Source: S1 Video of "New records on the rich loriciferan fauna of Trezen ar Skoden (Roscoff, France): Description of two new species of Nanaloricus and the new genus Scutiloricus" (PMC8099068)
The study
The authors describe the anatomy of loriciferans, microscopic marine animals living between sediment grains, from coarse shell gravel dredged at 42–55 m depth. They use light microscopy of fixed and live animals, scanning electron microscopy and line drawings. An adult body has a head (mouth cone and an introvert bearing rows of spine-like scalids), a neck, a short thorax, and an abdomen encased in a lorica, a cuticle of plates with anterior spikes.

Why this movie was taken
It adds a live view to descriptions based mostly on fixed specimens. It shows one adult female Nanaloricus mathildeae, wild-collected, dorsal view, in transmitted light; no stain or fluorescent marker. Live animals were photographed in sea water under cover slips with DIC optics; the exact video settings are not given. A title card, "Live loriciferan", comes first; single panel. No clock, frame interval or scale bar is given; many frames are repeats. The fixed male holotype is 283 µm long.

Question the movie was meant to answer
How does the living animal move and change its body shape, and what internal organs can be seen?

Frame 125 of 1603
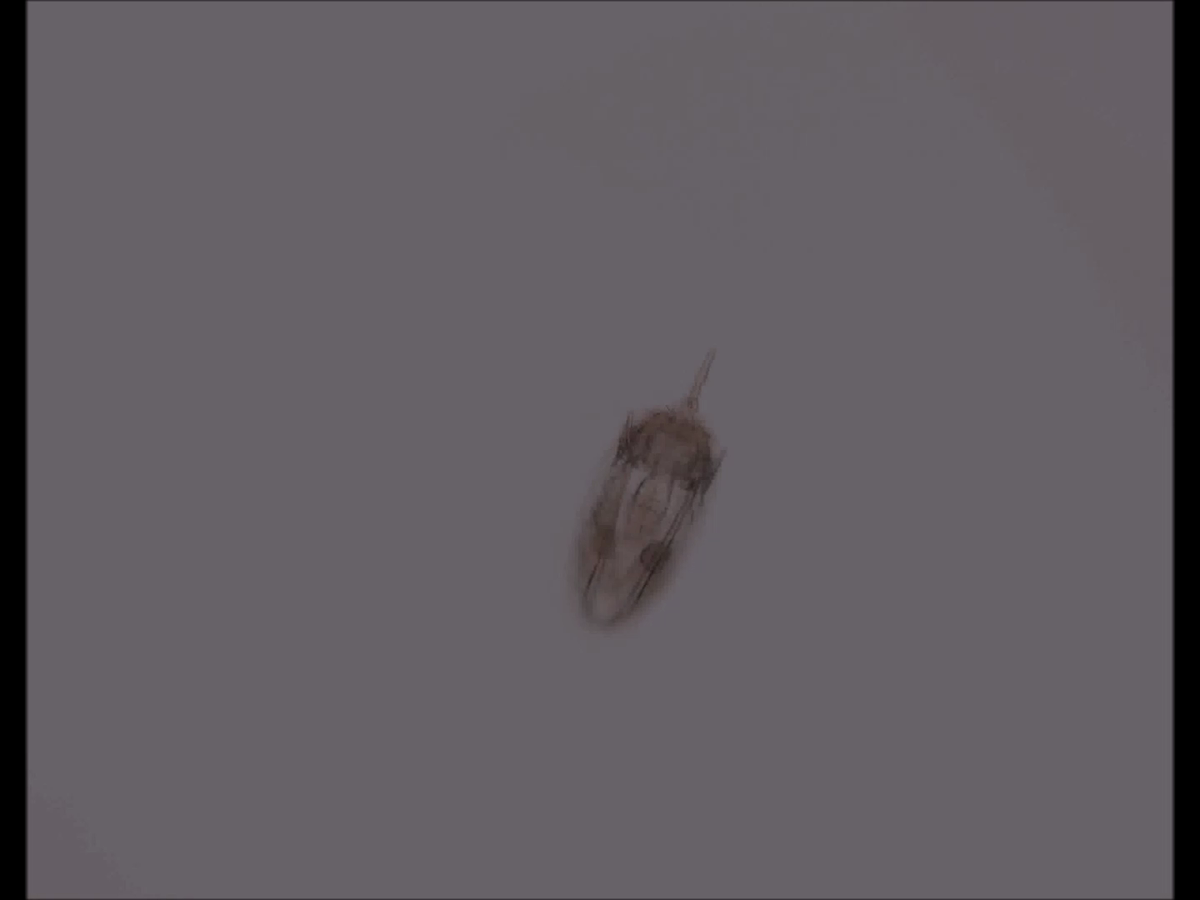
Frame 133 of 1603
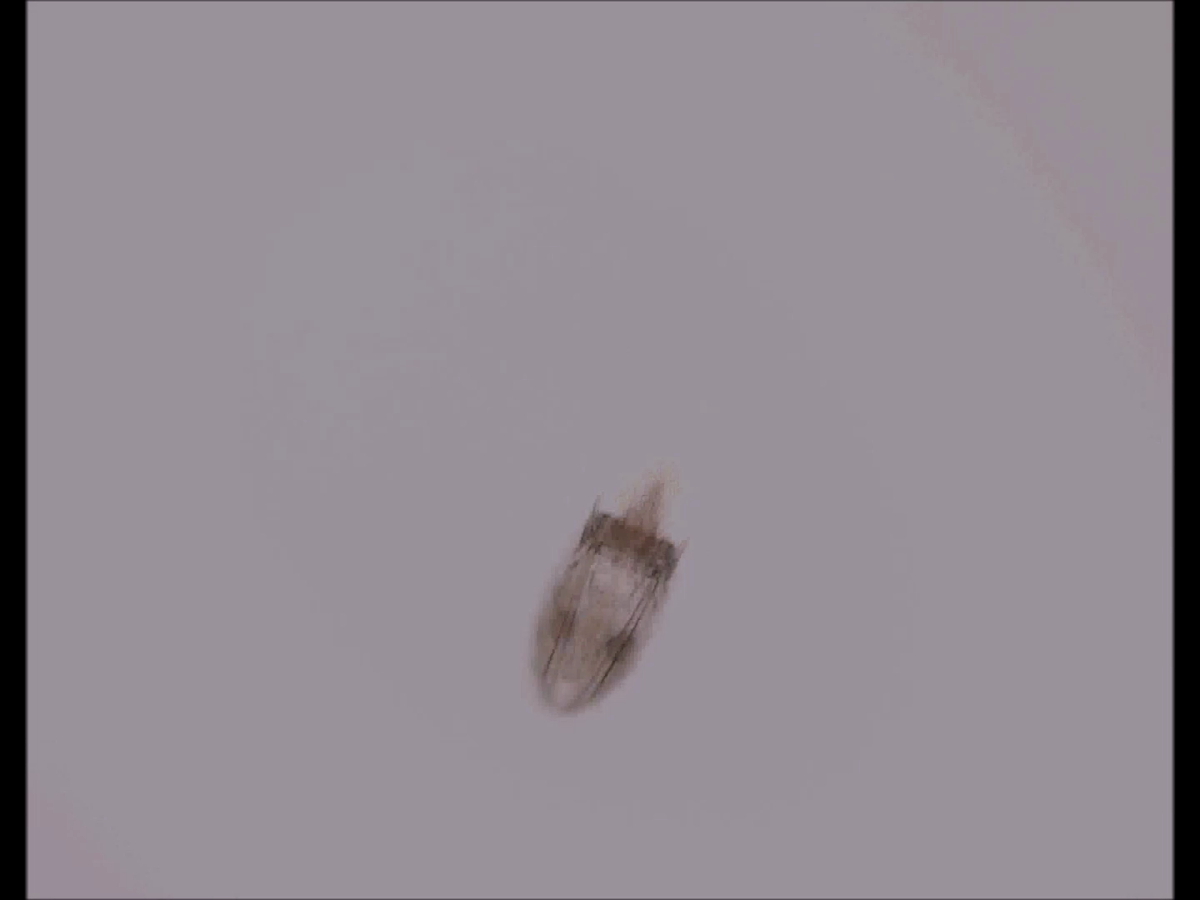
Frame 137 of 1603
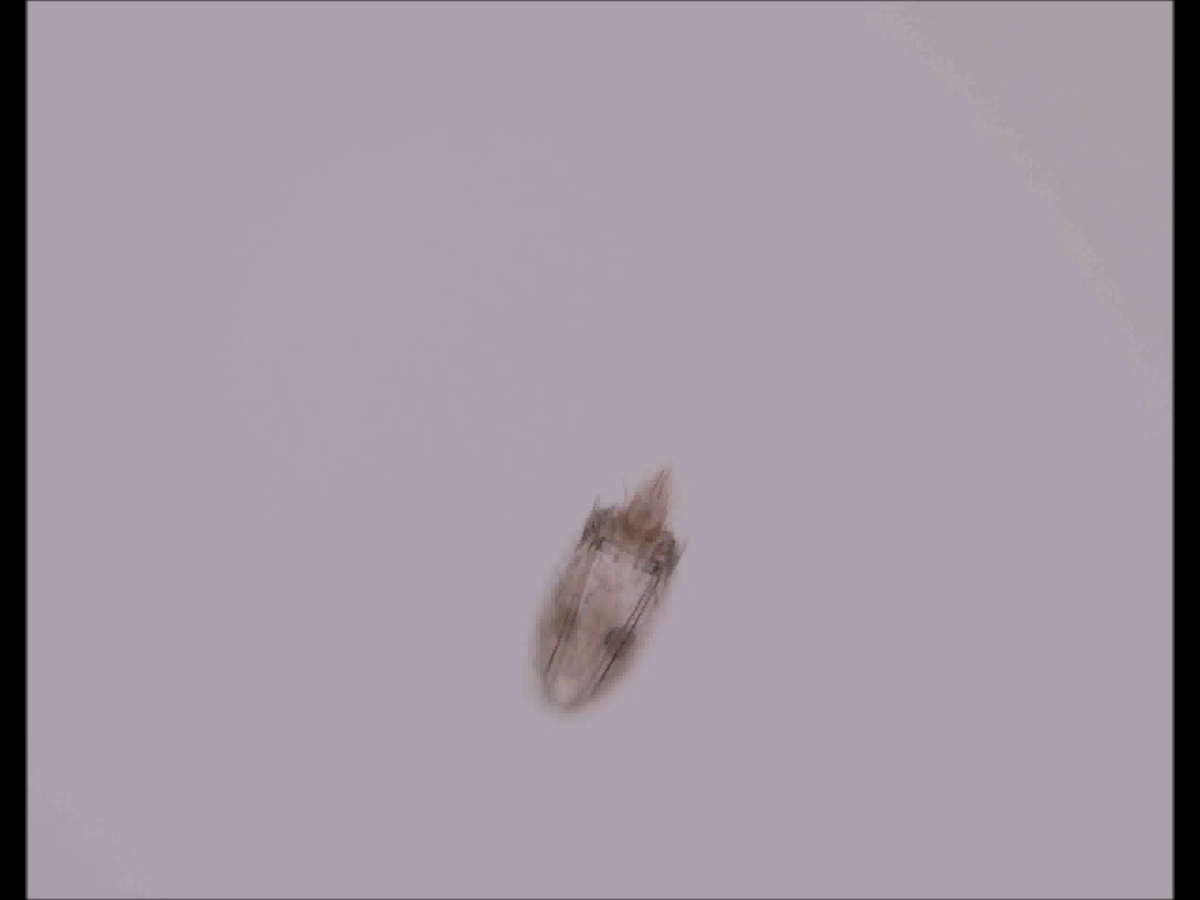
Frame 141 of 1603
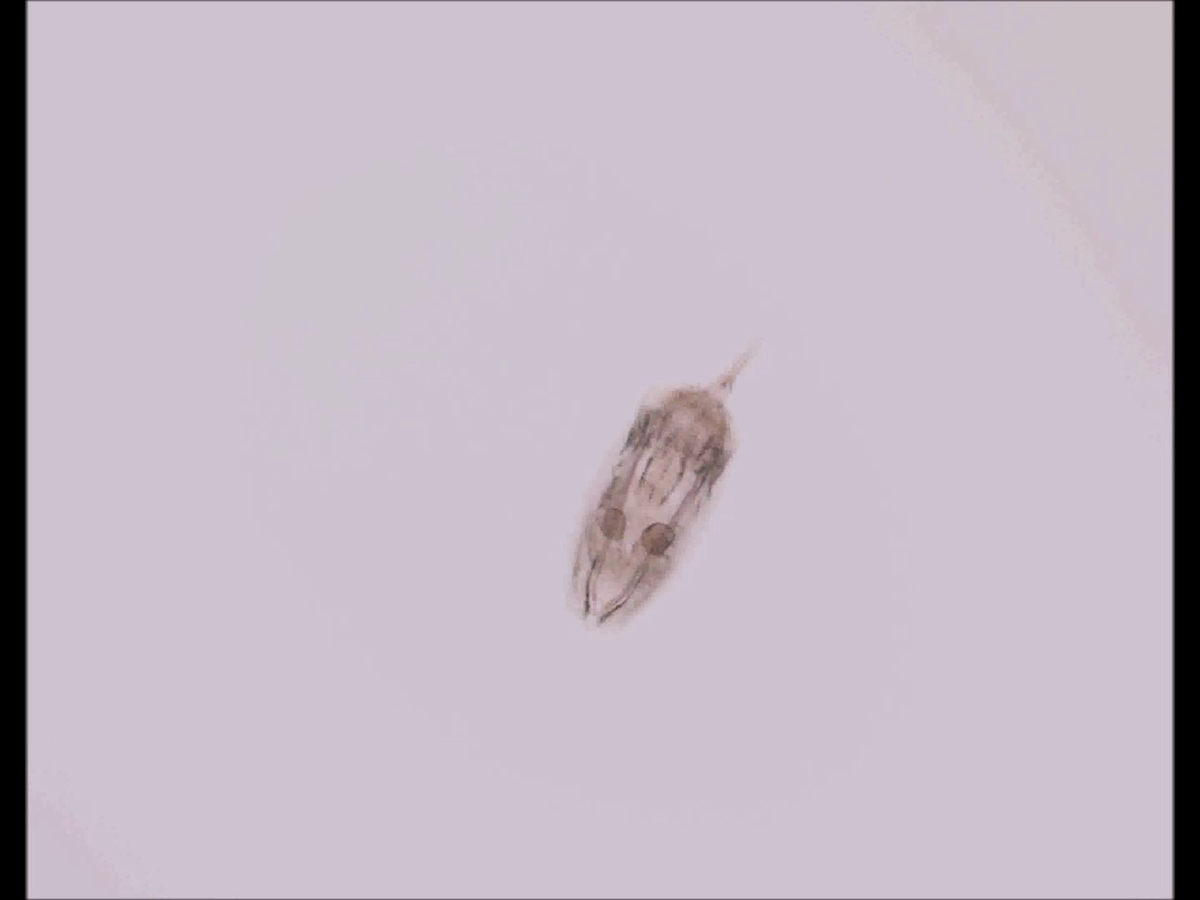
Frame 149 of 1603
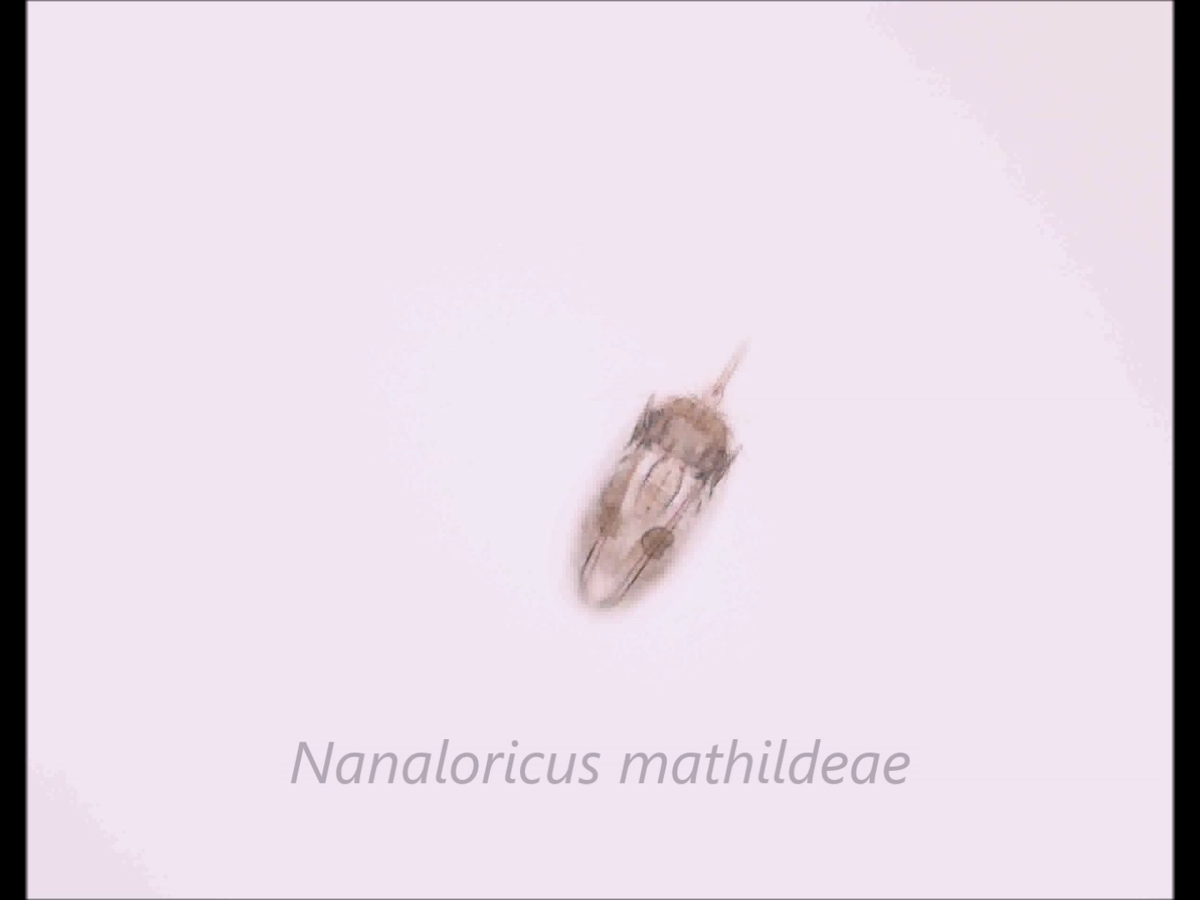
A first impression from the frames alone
Head cycle works as a ratchet: a backward step on retraction and a larger forward step on eversion. Frames: at least 27 retractions are recorded in the notes. Scalids are bundled forward when the head is in (137, 537, 705, 761, 1477) and splayed when it is out (364, 450, 1061). The lorica typically steps back about half its length, then forward by more, so most cycles gain ground. Background knowledge: backward moves and forward jumps are described for other nanaloricids (PMC3637080), and where viscosity dominates a perfectly reciprocal stroke gives no net travel. Inference: net gain implies that the two half-strokes differ, through scalid spread, path or timing with speed high enough for inertia to matter. The strokes fall between the views, so which asymmetry acts is unknown.

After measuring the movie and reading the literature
Loriciferan darts ahead by backing up first
In one filmed loriciferan, a microscopic marine animal, the body slid back about 0.4 of its shell length each time the head was pulled in and shot forward about twice as far when the head came out (forward step larger in 22 of 23 measured cycles); this gait was already described in words for its family.

This movie shows one loriciferan swimming by fits and starts. Between strokes it hangs almost motionless with the head out and scalids spread. Then the head snaps in, the scalids close into a forward-pointing bundle and the armoured body moves backward. When the head is thrown out again, the body shoots forward.

What cannot be tested comes first: there are no tracer particles, stroke intermediates or clock, so the source of thrust and any role of inertia remain unmeasured.

What is seen is clear. Over 23 measured cycles the backward step had a median of 0.42 lorica length and the forward step 0.75; forward was larger in 22 of 23. Net progress along the starting heading was positive in 19 of 23; the four others were cut short by stage movement or were large turns. In 20 hand-chosen cleaner cycles forward was larger in all 20, and the ratio, about two, hardly changes with the point tracked. Back steps lie within 3 degrees of the body axis and pauses move about 2.5 px. Stage pans occur, but are smooth and unrelated to head state.

The direction is informative. A head used as an anchor would draw the body forward as it retracts; here the body goes backward. It looks like breaststroke, with closing as recovery and opening as power stroke. Scalid posture fits, but scalids swept fully back were not clearly resolved, and head displacement or contact with the glass may contribute. Net gain does require that the two half-strokes differ.

Turning is uneven too: a median 2.4 degrees on retraction against 19 on the eversion stroke, larger in 22 of 23 cycles and in 14 of 14 with equal sampling windows. One cycle shows no difference, seven strokes turn little, and retraction turns more in the last seven cycles. Whether the turn precedes the thrust depends on the reference point, so that idea was dropped.

The source paper mentions only body retractions while the animal moves and pictures both scalid postures. The gait is already in print: PMC3637080 describes backward movements followed by forward jumps with head retraction and extension in adult nanaloricids, and calls the scalids propulsive. Copepod nauplii also slip back on each recovery stroke.

What is left is measurement from one animal under a cover slip: step sizes, a two-to-one ratio and turning concentrated in eversion. That is a modest extension of known behaviour. High-speed, stage-locked video with particles would test rowing and steering.

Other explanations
1. Stage or slide motion makes the steps. Against: steps follow head state and body axis, pauses are still, real pans look different. About 2%.
2. Landmark artefact from the bulging head or body tilt. For: apparent core length varies from about 240 to 270 px and focus shifts. Against: ratio 1.93-2.04 for every lorica point tried. May bias step size by about 10%, cannot create it. About 2%.
3. Water displaced by the head and mouth cone moving in and out, rather than scalid drag. For: they move together (PMC3637080). Against: nothing here separates them. About 14%.
4. Pushing against slide, cover slip or mucus. For: the animal is under glass. Against: it tilts and drifts through focus, so is not wedged; no contact seen. About 12%.
5. Inertia-dependent speed asymmetry as an addition to any of these: not testable, as strokes fall between decoded frames.

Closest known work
PMC3637080 (opened), the nearest: adult Nanaloricidae move by 'short backward movements followed by forward jumps' accompanied by retraction and extension of the head; clavoscalids and anterior spinoscalids appear propulsive. SAME: the whole qualitative finding. DIFFERS: no turning found by keyword and no step sizes or net gain in the passages read; its two movies could not be viewed, so they may show both.
PMC3480368 (opened), copepod nauplii: forward power and backward recovery steps, spread versus collapsed setae, turns before or during jumps; recovery is 10-40% of the power step in Acartia. SAME: stroke logic. DIFFERS: crustacean limbs; here about 50%.
PMC8099068 (source, opened): retractions while moving, mentioned only.
PMC10565385 (opened): fossil introvert muscles, locomotion in general terms.
Searches 18, 19, 25-27, 31 and 36 showed no loriciferan kinematics in titles or abstracts. Left as new: the step sizes, the two-to-one ratio and the uneven turning, in one animal. The older non-open loriciferan literature was not reachable.

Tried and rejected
- Turn first, then thrust: the answer moves from 0.61 to 1.68 of the turn with the reference point, so it is dropped, including the midpoint result in a check.
- Longer window explains the turning: rejected, 14 of 14 equal-window cycles agree.
- Background specks as tracers: none could be followed; most detections look like compression texture.
- Slow slip back while settling: median near zero, slightly forward; slides at 376-400 are most likely stage motion.
- First segmentation returned nothing, replaced in a check.
- Absolute speed and Reynolds number: no clock or scale bar.

